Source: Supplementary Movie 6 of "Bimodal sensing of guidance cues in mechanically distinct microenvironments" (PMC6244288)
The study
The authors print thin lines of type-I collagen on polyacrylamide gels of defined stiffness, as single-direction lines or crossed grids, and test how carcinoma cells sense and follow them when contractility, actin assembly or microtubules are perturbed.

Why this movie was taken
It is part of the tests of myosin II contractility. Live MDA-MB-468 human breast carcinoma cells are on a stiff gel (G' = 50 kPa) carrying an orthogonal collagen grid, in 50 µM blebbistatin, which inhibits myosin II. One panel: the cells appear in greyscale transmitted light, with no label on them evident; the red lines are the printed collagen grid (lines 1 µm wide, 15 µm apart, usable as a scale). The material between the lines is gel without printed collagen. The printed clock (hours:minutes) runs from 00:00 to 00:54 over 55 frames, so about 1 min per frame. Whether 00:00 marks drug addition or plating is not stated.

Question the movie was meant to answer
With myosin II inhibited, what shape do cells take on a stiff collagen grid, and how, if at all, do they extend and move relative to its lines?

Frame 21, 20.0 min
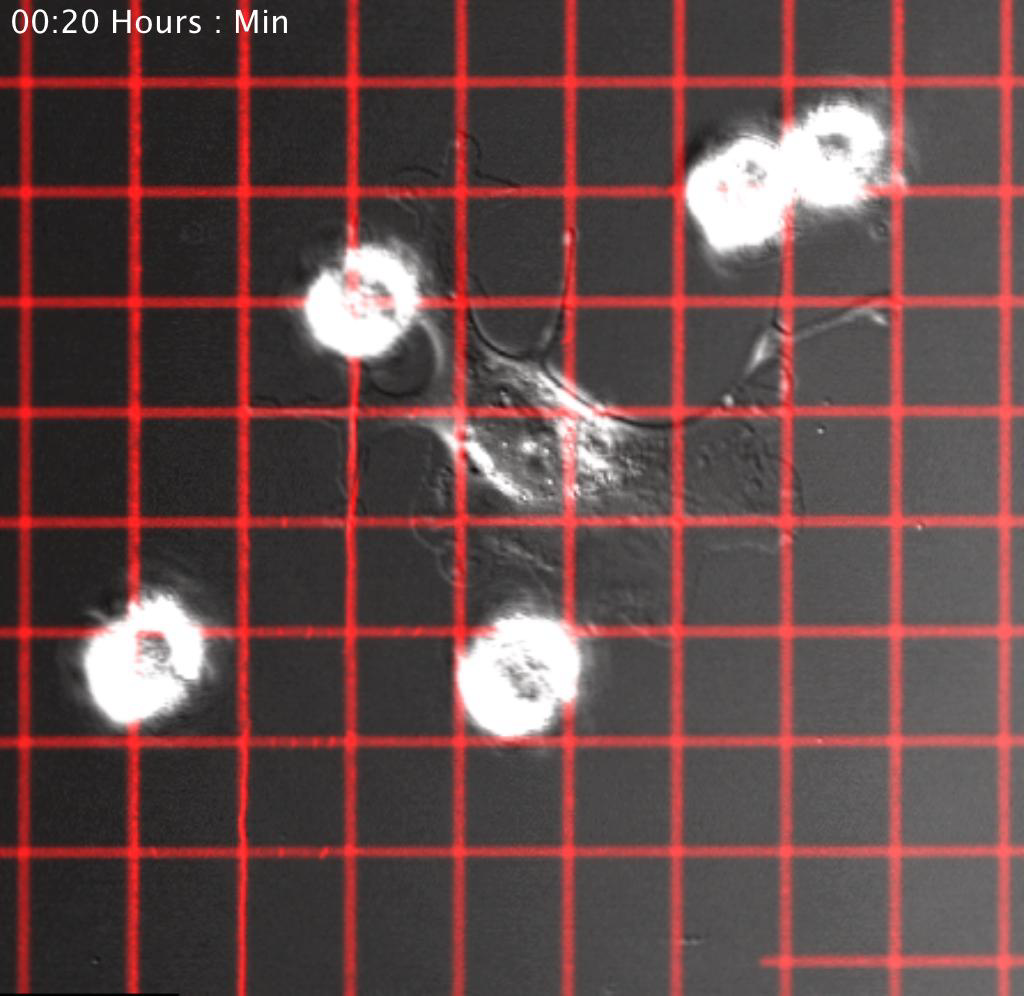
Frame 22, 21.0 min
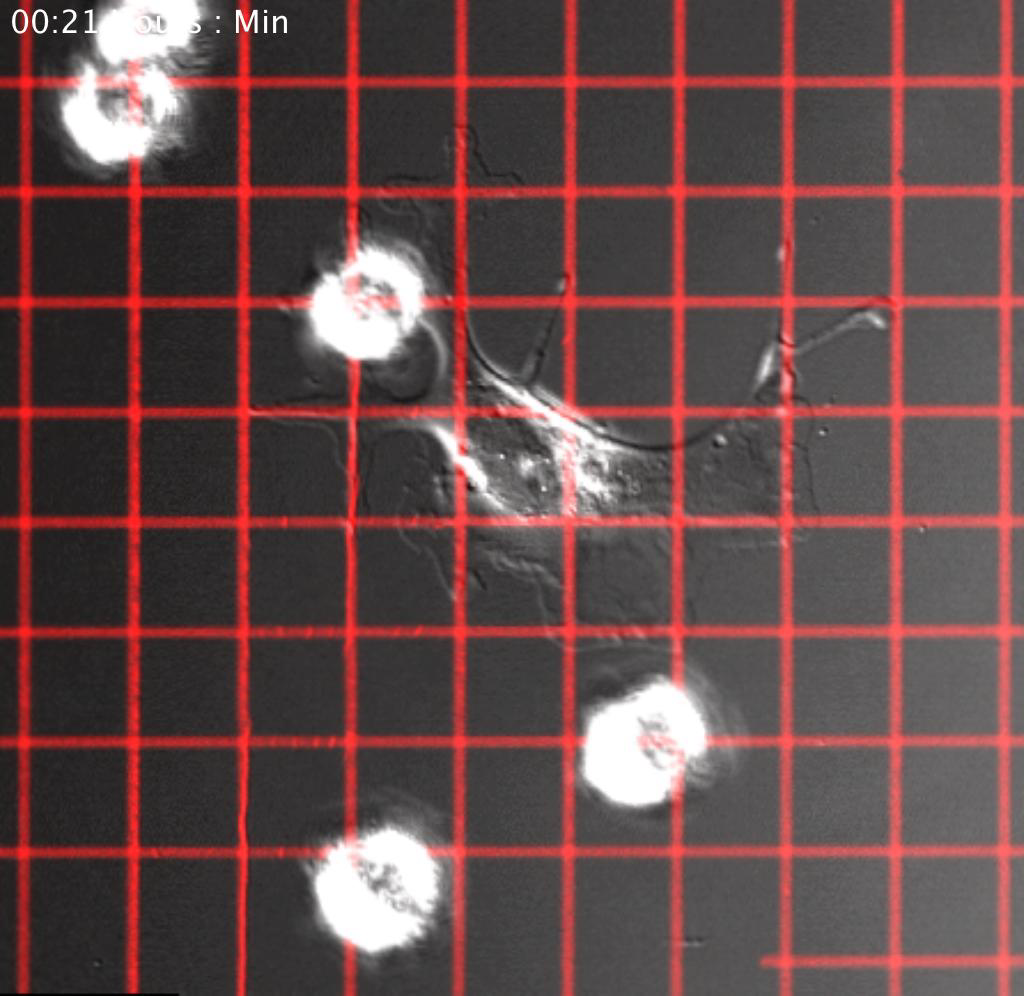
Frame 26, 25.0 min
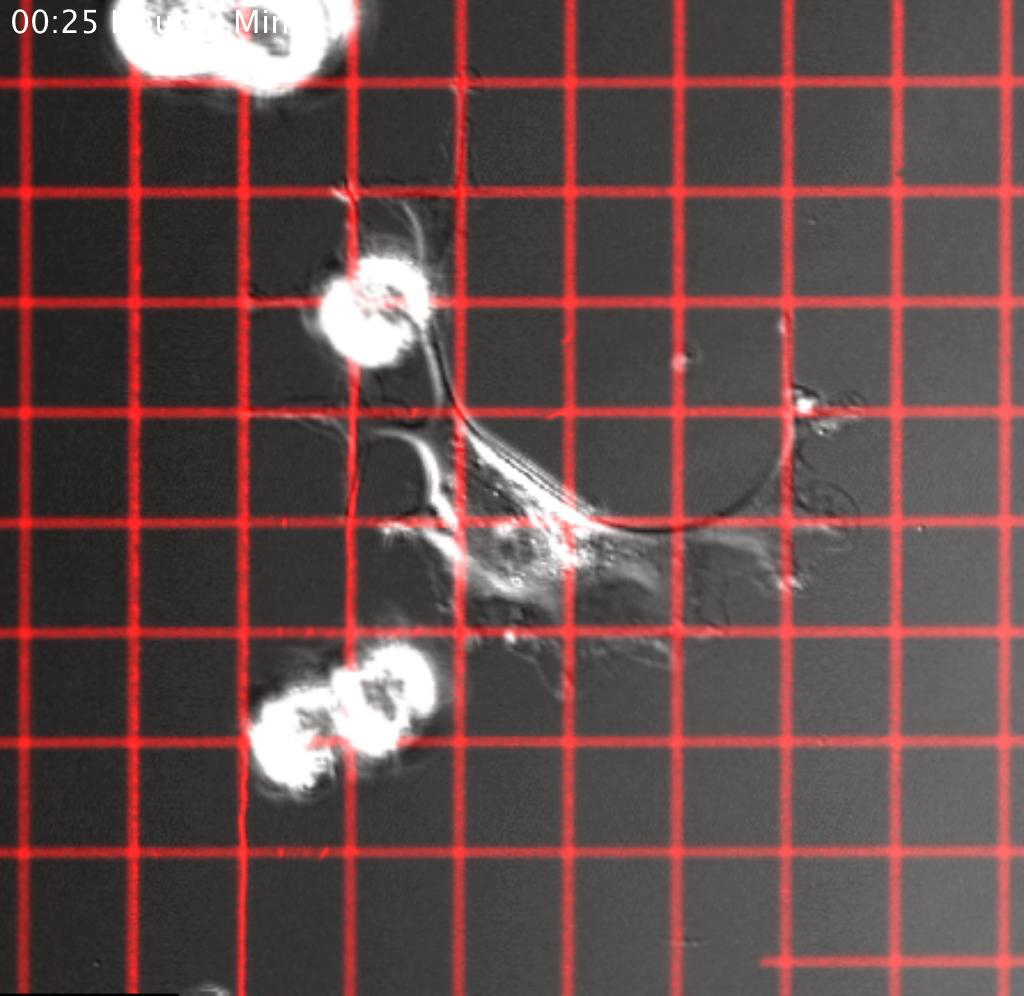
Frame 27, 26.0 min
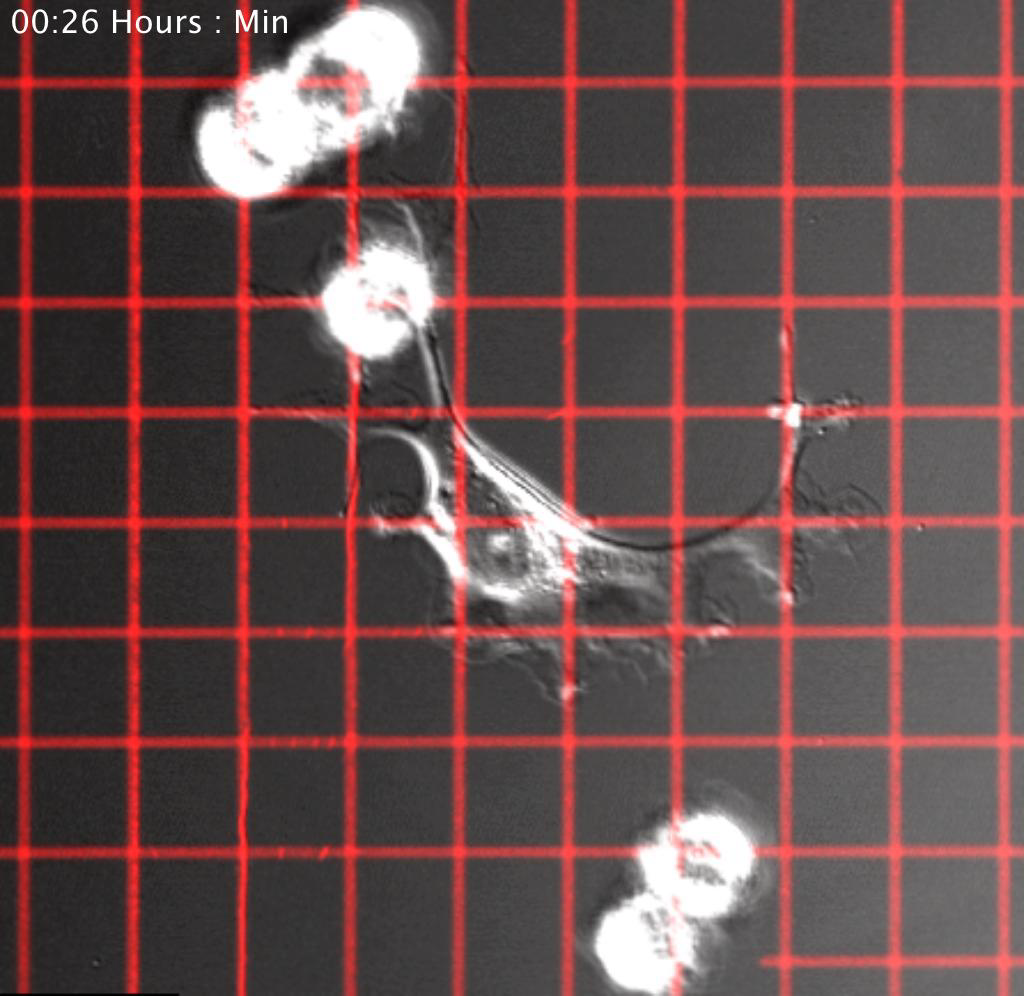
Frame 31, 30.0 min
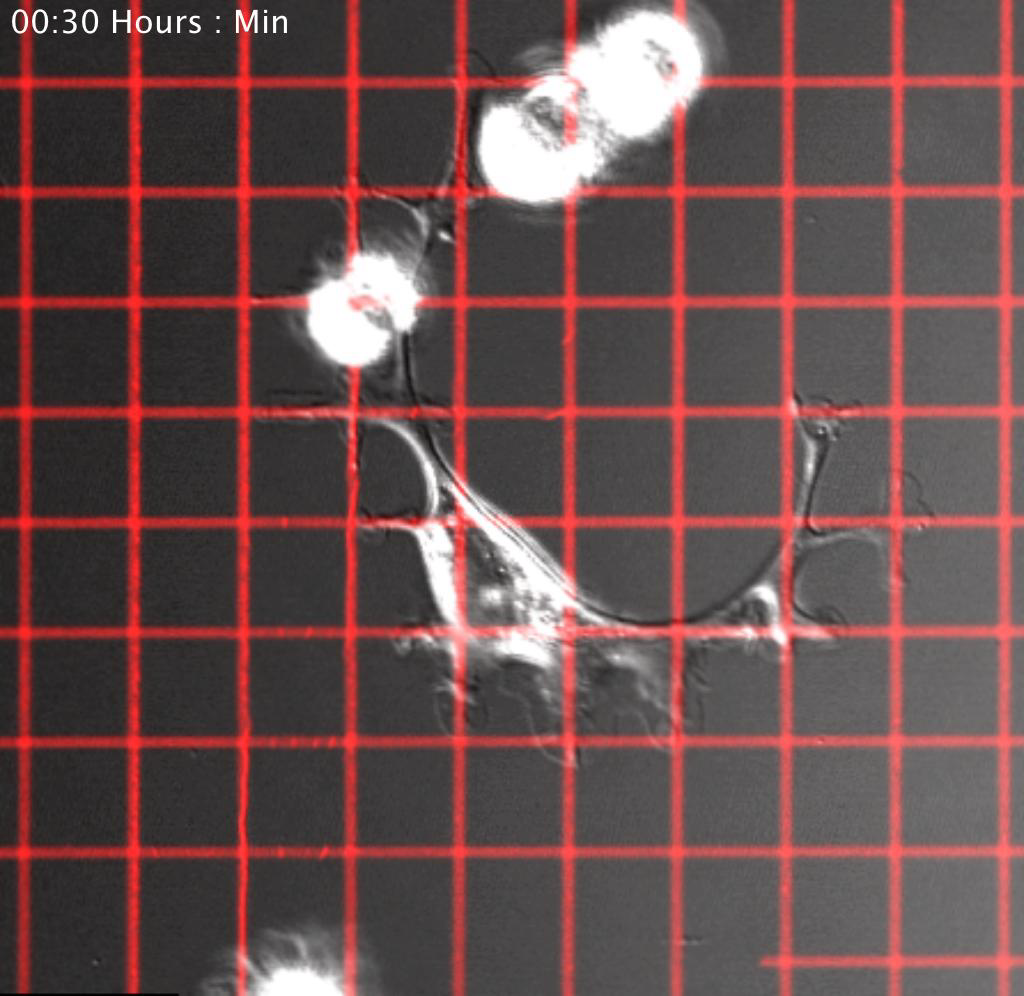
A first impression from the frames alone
The rear edge ignores collagen lines that the front edge obeys. The concave rear sweeps downward over several vertical and horizontal collagen lines as one smooth arc, without obvious cusps or pauses where it crosses them, while the front of the same cell breaks into one spike per vertical line. Elsewhere the rear is held at discrete tips for many minutes. Inference: adhesions under the sheet may already be dissolved or never mature behind the front, leaving strong adhesion only at arm tips and crossings. A suspended, tensed edge that has peeled off the gel would look similar.

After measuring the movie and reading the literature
Cell rear slides over lines its front follows
In one myosin-inhibited cancer cell, the front pushed spikes out along collagen lines while a long stretch of the curved rear crossed similar lines without a clear notch or long stop, although it had earlier been held on one such line and slowed at another.

A carcinoma cell on a collagen grid must make attachments at its front and lose them at its rear. The first reader saw the rear of one myosin-inhibited cell ignore lines that the front obeyed. The mechanism cannot be tested here: there is no adhesion label, no height signal and one frame per minute. All that follows is from 1 cell in 1 movie.

The contrast in shape holds. Twenty-six frame-by-frame measurements at 2 vertical lines show no clear cusp: -0.04 +/- 0.10 um from a smooth curve, at most 0.22 um lag, against 0.00 +/- 0.06 um in gaps. The front spikes out at three lines by a median 5-9 um. The front was traced by a different method, but the difference is more than tenfold.

The speed evidence is mixed. At a gap column, 3 of 5 horizontal lines were passed with at most about 12% slowing in the first interval, one of them (y=633) with a small slow-then-fast pair. One line, y=742, coincides with a slowdown from about 1.6 to 0.9 um/min that lasts to the end, while the arc's right end settles on another line. The first line, y=410, was slower in two columns and not in a third. Pooled, the edge was slower on horizontal lines in 3 of 5 columns, including 2.16 against 2.61 um/min at a vertical line. Brief, weak drag is therefore possible; stops under about 15-20 s could not be seen.

The edge does not always ignore lines. It was held on one line for about 17 frames before release, which is also the positive control. A fibre tied it to a second line until about frame 22, a remnant was left at a crossing, and the right arm later protruded backwards along a line.

The best reading, about 65%, is a tensed edge hung between a few anchors, with contacts behind the front too weak to notch it. Whether they dissolved, never matured, or the sheet had lifted is untested. The Supp. Fig. 6 legend reports diffuse adhesions under blebbistatin, but I did not open that image.

The source models smooth arcs between adhesions and plots tip oscillation. I found no rear-crossing account in the passages read. The nearest paper opened shows arcs between anchors without myosin IIA. What remains new is a moving arc crossing adhesive lines, seen once; 0 of 5 other movies offered a comparable event. I rate it a new case of a known kind, of modest interest.

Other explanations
(1) Weak pinning with brief stops hidden by 1-min frames: about 25%. For: lines are crossed in about 0.4 min; slower intervals at x=678, y=410 and y=742; slow-fast pair at y=633. Against: no clear cusp, and a stop of 30 s or more would roughly halve a step. Only y=742 (about 46% slower) comes near that, so a stop there is not excluded. (2) Sheet already lifted over the lines: a sub-mechanism of the best explanation, not separable. For: thick sharp rim, arms lifted off lines. Against: remnant left at a crossing. (3) Any retracting free edge is rounded by tension and only protrusion follows collagen: the ordinary version of the best explanation, more likely than a special adhesion state. (4) Tracing or overlay artefact: about 5%. The rim is visible by eye and um-scale front spikes are found in the same images, but the front used a different tracing method. (5) y=742 slowdown caused by the line rather than by the new right anchor on x=678: cannot tell.

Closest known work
PMC8391736 (opened by keyword) is the nearest: U2OS cells on cross patterns form circular invaginated arcs between anchors even without myosin IIA. Same: smooth arcs with low contractility. Left as new: a moving rear arc that passes over adhesive lines, in 1 cell. PMC6244288 (source; opened by keyword): same experiment, arc and R/d framework; no rear-crossing account found. Abstract openings only, leads not tests: PMC3669322 (crawling-cell model with adhesion dynamics and heterogeneous substrate), PMC3086868 (adhesion strength and keratocyte shape), PMC7153896 and PMC9755580 (stripes, front and rear). Striped-pattern keratocyte studies and the actomyosin-bridge paper are recalled from memory and were not retrieved, so priority there is unchecked.

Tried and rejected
Claim "ignores lines" rejected as too strong: 1 of 5 horizontal lines slowed the edge clearly, 1 is ambiguous, and 3 of 5 columns are slower on lines when pooled. The tracing failed on the steep right side, so chord length and crossings there were not measured; the left edge at x=461 was not tested. The +/-35 px comparison has only 5 rear values on a line. Comparison with arc radii in Fig. 2f dropped, because a fitted bottom radius (about 12-29 um in most frames) is not the paper's measure. Repeated frames rejected, and stage drift apart from the unexamined frame 11 reading. Movies 1, 2, 4, 8, 9, 12 not opened. Two literature searches did not return the papers sought.

